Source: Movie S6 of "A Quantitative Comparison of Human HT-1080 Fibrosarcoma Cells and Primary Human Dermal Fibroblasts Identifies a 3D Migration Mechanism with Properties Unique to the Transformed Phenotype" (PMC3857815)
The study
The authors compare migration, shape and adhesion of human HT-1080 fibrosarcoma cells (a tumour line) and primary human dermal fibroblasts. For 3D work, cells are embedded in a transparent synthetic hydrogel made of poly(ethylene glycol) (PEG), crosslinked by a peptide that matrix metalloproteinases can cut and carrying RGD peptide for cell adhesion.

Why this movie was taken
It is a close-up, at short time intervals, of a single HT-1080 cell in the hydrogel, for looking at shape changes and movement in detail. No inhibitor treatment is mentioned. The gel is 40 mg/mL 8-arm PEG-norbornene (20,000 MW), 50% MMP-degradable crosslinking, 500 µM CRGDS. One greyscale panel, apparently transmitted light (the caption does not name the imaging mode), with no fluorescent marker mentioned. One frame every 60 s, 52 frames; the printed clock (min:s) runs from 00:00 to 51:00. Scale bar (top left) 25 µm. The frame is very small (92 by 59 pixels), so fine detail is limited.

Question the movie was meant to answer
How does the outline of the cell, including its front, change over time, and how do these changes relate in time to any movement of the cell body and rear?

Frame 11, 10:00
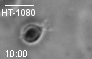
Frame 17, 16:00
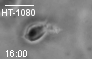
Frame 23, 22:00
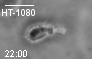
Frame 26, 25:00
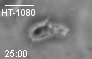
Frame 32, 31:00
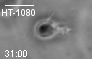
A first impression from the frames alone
The cell builds its broad processes in two steps: a thin thread first, then a lobed swelling along the same line. Seen: three times a faint straight thread comes first and a wider, lobed segment then forms on it. The lower branch is a thread at 10:00 and has a head at 11:00. The second front arm is a faint thread near 36:00-37:00 and a lobed head by 38:00-39:00. The rear thread of 44:00-46:00 carries a swelling at 48:00 and a wedge at 49:00. The order is the same at both ends of the cell. Inference: a bundled-actin pioneer may cut or loosen the gel along a line, and pressure or branched actin may then inflate the opened path. This would turn the choice between 'actin spike or bleb' into a sequence. Counterexamples: the leading spike of 32:00-43:00 only thickens slightly, and the side spike never forms a lobed head.

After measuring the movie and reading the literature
Thin thread sometimes precedes a wider cell arm
In one gel-embedded tumour cell, two of the three arms examined started narrow and became wider and lobed along nearly the same line, with a clear lead of only about one minute; the rear arm did not follow that order, two other arms in two other cells formed lobes with no thread, and a thread-then-bleb sequence was already published in 2013 for invading macrophages.

A cell in a gel with pores far smaller than itself must open its own path. The first reader proposed that this HT-1080 cell does so in two steps, a pioneer thread and then a lobed swelling on the same line, at both ends. The count is 2 of 3 arms in this cell, and 3 of 6 events over three cells, so the order is not a rule.

At the front it holds weakly. The first branch is a 2-3.5 pixel line at 10:00 and a 3.5-4.5 pixel lobe a minute later; at a lower contrast threshold the earlier line is already as wide as the lobe criterion. The second arm is a stub below the strict noise limit at 36:00-37:00, a detected narrow process at 38:00, a head at 39:00 and about 4-6 pixels wide afterwards. Each has one clear frame of lead. The inner 5 µm of the second path had been occupied before, and the lobe lies slightly off the thread's line.

At the rear it fails. The process is clubbed at 35:00-41:00 and becomes a faint thread afterwards. A second thread appears at another angle, the swelling of 47:00-49:00 forms at the fork near the cell, and it shrinks by 50:00. Front lobes also collapse into threads, and the long spike stays about 2 pixels wide without a lobe.

The two movies at 15 s give 1 of 3. S7 opens with a thin process about 20 µm long along which bright lobes advance from the cell between 6 and 12 min; its history is unseen, it fades first, and measured width hardly changes. S7's side arm starts as lobes and S5's tip forms round lobes without a thread, the reader's own refutation condition. S2, S12 and S19 are too slow.

Mechanism is untested: transmitted light shows neither actin, pressure nor gel cleavage. A tapering arm gives the same narrow-to-wide record at a fixed point; the lobed S7 side arm does.

The paper reports bleb-like expansion and contraction and plots part of this movie in Figure S6U; it does not state the thread-first order in the passages read. Its fixed cells show spikes ahead of bulges. The sequence is in print for Theileria-transformed macrophages in Matrigel: 'membrane blebs expand along existing filopodia-like protrusions' (PMC3782453). Microspikes as precursors of thicker protrusions are also known (PMC8394122).

Verdict: an optional, marginal front event, partly confirmed; what is left as new is only the cell type and gel. Low interest.

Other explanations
(a) Tapered tip, about 35%: any tapering arm that advances and thickens looks thin then wide at a fixed point, with no separate pioneer. For: S7's visibly lobed side arm also reads 2-2.5 px at first detection and 4-4.5 px minutes later; thin length ahead in S6 front 1 is only 0.9-2.6 µm. Against: S7's initial process is long and present minutes before filling.
(b) Focus or sheet edge, about 12%: a line may be a sheet side-on or an arm entering focus. For: single plane, second arm begins at noise level, dark dot beside the f11 line. Against: lateral position nearly stable, and the spike keeps its width for about 6 min.
(c) Re-inflation of an old collapsed path, about 8% as main cause: inner 5 µm of the second arm was previously occupied, and S7's first process shows paired parallel lines in plane 3, like a collapsed process or tunnel of unknown history. Against: outer part of the second arm was fresh.
(d) Chance succession of spikes and lobes in a busy region: 3 of 6 events cannot reject this. It can coexist with the others.

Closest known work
NEAREST, PMC3782453 (opened): Theileria-transformed macrophages in Matrigel; 'membrane blebs expand along existing filopodia-like protrusions', from the base outward, measured every 15 s, and they retract. Same: order, line, base-outward filling, reversibility, 3D matrix, proposed pressure. Differs: cell type, Matrigel rather than a synthetic MMP-cut gel, front only. Left as new: only the same kind of event in HT-1080 cells in a PEG gel.
PMC8394122 (opened): microspikes in breast acini are precursors of longer protrusions and widen basement-membrane pores mostly without proteolysis. Differs: actin thickening, no bleb lobes.
PMC4167701 (opened): lamellipodia overrun filopodia shaft adhesions in 2D.
PMC12117036 (opened): filopodia aid confined migration; no such sequence in the passages read.
PMC5010735 (abstract opening only): zebrafish progenitors alternate blebs and actin-rich protrusions.
PMC3857815: source paper.

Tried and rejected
S5 branch widths: baseline contaminated by the nearby broad front (6-7 px), not used; the S5 call is visual. Tip tracking of the second arm beyond f41 runs to the axis end over a bright background band, not used. Rear thread and swelling on one line: rejected, two lines and a fork. Second arm as pure retracing of an old pseudopod: rejected, only the inner 5 µm overlaps. S7 width as proof of widening: rejected, width barely changes, only contrast and images show filling. S2, S12, S19: too slow. Source passages were read early, before measurements were finished. No tool calls remained for this revision, so it only re-reads existing results.

